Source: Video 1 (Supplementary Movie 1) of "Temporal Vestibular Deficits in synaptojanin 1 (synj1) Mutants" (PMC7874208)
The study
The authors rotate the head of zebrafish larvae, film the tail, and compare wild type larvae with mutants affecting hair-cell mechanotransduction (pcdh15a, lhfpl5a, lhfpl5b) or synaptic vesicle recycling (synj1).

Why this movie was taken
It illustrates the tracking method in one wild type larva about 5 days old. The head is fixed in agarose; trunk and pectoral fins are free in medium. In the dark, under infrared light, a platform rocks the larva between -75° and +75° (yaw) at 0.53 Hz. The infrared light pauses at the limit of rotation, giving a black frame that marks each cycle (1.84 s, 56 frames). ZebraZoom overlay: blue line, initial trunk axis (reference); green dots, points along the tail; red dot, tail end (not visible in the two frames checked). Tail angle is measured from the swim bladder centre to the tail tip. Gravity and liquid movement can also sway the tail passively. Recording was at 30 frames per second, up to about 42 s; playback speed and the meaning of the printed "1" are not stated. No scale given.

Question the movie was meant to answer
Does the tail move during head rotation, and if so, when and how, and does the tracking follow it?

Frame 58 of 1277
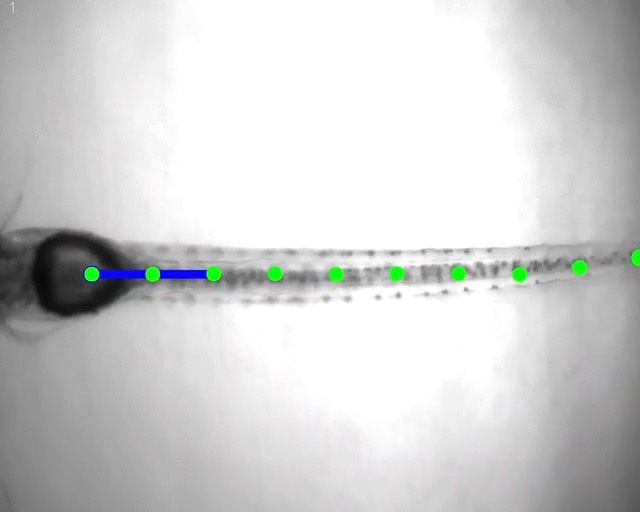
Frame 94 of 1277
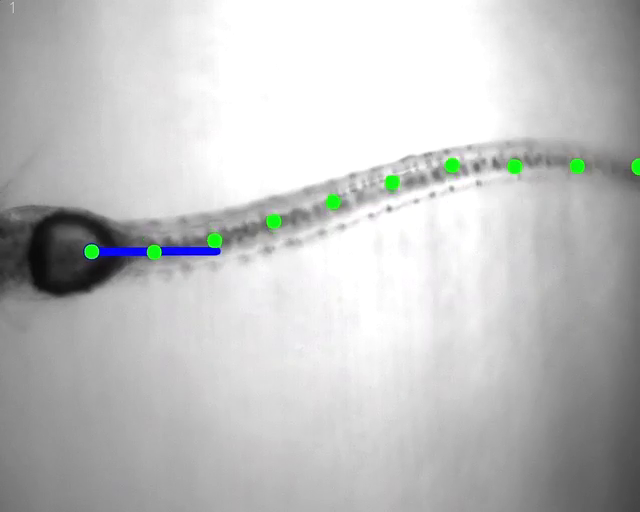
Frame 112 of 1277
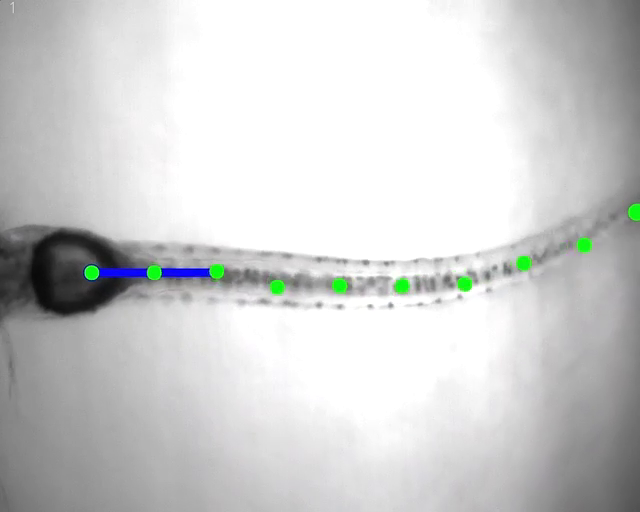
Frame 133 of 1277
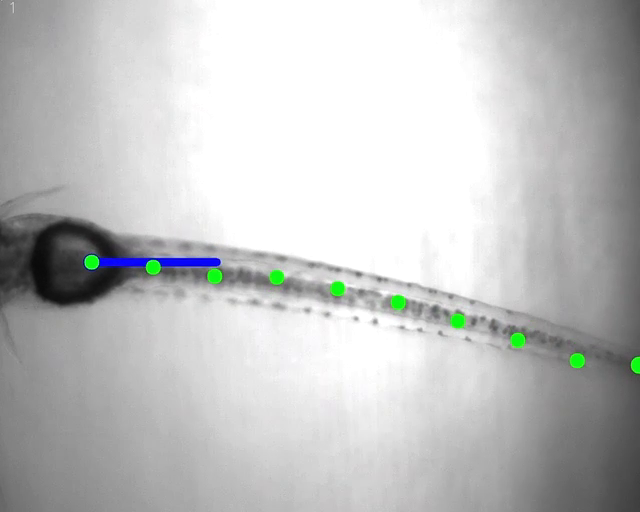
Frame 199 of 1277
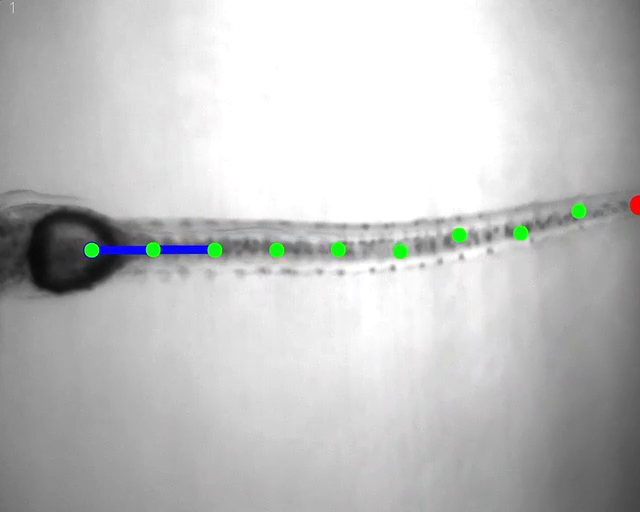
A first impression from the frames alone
Swim bursts are gated by only one of the two rocking directions. Seen: fast reversals with rostral trunk and caudal tail curved oppositely recur about 0.7-1.2 s after the marked limit in nearly every cycle (examples: frames 58, 292, 401, 511), while the return sweep is mostly a smooth crossing. The notes count 20 of 22 cycles for the whole movie. Known: opposite tilts should drive left and right utricular afferents in mirror fashion, so a symmetric system should swim twice per cycle. Inference: one tilt direction, its velocity or its acceleration gates the spinal swim circuit. This larva may have a lateralised vestibular threshold, or the mount may make the stimulus asymmetric. The background mentions tail movement, but not one-sided, phase-locked swimming.

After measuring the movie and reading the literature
Rocking triggers swimming more in one direction
One fish larva rocked from side to side thrashed its tail in all 22 cycles near one tilt limit and in at least 14 of 22 near the other, usually more weakly, so its response was biased to one side but not restricted to it.

The decisive tests, turning the larva round and measuring many larvae, cannot be run on this movie, and the strict claim came out false. In one larva, swim bends occurred in all 22 cycles near one tilt limit but also in at least 14 of 22 near the other. What remains is a moderate bias of unknown cause.

The head is held and the platform rocks. The free tail sways smoothly and also makes fast S-shaped bends. I traced the midline in every available frame (one in three), took the angle of the rear against the front, and removed the sway typical of each phase. Bends fall into two groups half a cycle apart. Median peaks are 17 and 7 degrees (Wilcoxon p = 0.003). Measuring from the paper's overlay dots instead gives 22 and 16 cycles and the same direction of bias (p = 0.007); the quiet part of the cycle gives 0 of 22 by midline and 1 of 22 by dots.

The bias has limits. The favoured side is stronger in 16 of 22 cycles (sign test p = 0.052), 8 of 11 in each half of the movie. Frames 139-148 and 424 bend in the supposedly smooth sweep. Figure 2C, apparently this recording at full rate, shows smaller bursts in most later cycles, so my sampling undercounts them.

The bursts need the inner ear: pcdh15a and lhfpl5a mutants lack them, lhfpl5b mutants keep them. This says nothing on why one side is stronger. Bursts start after peak speed and near the limits, which suggests tilt, but a delayed response to speed is possible.

Is the bias the rig's or the larva's? Among seven wild type recordings in the figures, read by eye, three favour the half seen here (1E, 2B, 5B in part), two seem to favour the other (4A later, 6B), and two show no clear side (3A, 4F). That leans away from a fixed rig fault but is weak: Figure 6B has no marks, and the background brightens only near the favoured limit. A crooked mount is as likely as a biased ear or brain.

The paper plots these bursts but I found no discussion of direction; all figures, Image_1 and the script were checked. Strong lateral force on otoliths is already known to add swimming, and vestibulospinal neurons prefer one roll direction. New here is only the count in one larva.

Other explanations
1. Strict gating by one direction: about 3%. For: 22 of 22 cycles have the strong burst. Against: 14-16 of 22 also burst on the return.
2. Rig asymmetry fixed to the platform (motion profile, meniscus, stray light) as sole cause of the bias: about 20%. For: lower right background brightens about 30-45 grey levels only near the favoured limit; 3 of 7 figure recordings favour this half. Against: 2 of 7 seem to favour the other. Mutants without inner-ear function do not respond, but that does not exclude a rig asymmetry acting through the ear.
3. No lasting bias, chance over 22 cycles: about 7%. For: sign test p = 0.052. Against: 8 of 11 in both halves, Wilcoxon p = 0.003 and 0.007 on two measures.
4. Passive sway or drag: under 3%. It explains the smooth baseline kept in mutants, not fast S-bends.
5. Tracking or compression artefact: under 2%. Bends are visible in pixels.
Sampling at 10 per second exaggerates the bias but does not create it: Fig. 2C at full rate shows it, weaker.
Velocity instead of tilt drive (about 30%) is a separate question, compatible with the main reading. Neural or ear bias against a crooked mount: untested, about even.

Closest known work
Nearest: PMC7874208 (source; opened). Same assay, apparently the same recording; evoked bursts and inner-ear dependence reported and the unequal clusters plotted, but direction not analysed. What is left as new is only the count: 22 of 22 against 14 of 22 cycles in one larva.
PMC5606998 (optical trapping of otoliths; opened passages): lateral force on one otolith bends the tail to the other side; strong force adds swim-like oscillation. Differs: fictive force, no individual side bias in the passages read.
PMC10006170 (bend reflex; opened passages): head-embedded larvae bend to the ear-up side; one-sided tangential nucleus ablation impairs only ablated-side-down tilts. Differs: slow bends; in free fish, swimming trials were left out.
PMC9908314 (Tilt in Place Microscopy; opened passages): vestibulospinal neurons prefer ipsilateral roll and respond more to larger tilt. Differs: calcium imaging.
PMC6113563 (rig paper; opened passages): larva rocks about an earth-horizontal axis in its frontal plane, so the stimulus is lateral tilt.
PMC7054361 (motor asymmetry; abstract opening only): intrinsic motor lateralisation without visual cues. Differs: not tilt-evoked.
PMC9772181, PMC9420129: abstracts only.

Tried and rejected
Frame differencing mixes sway with swimming. The whole-midline residual was too noisy (about 4.8 px), so the bend measure was used. 'One direction only' failed at every threshold from 4 to 12 deg. The per-cycle sign test was not significant (p = 0.052), which weakens the bias. A rig-only cause was not ruled out. Figure traces could not be digitised in the sandbox and were read by eye. Searches found no paper on side bias in tilt-evoked swimming, within titles and abstracts only.

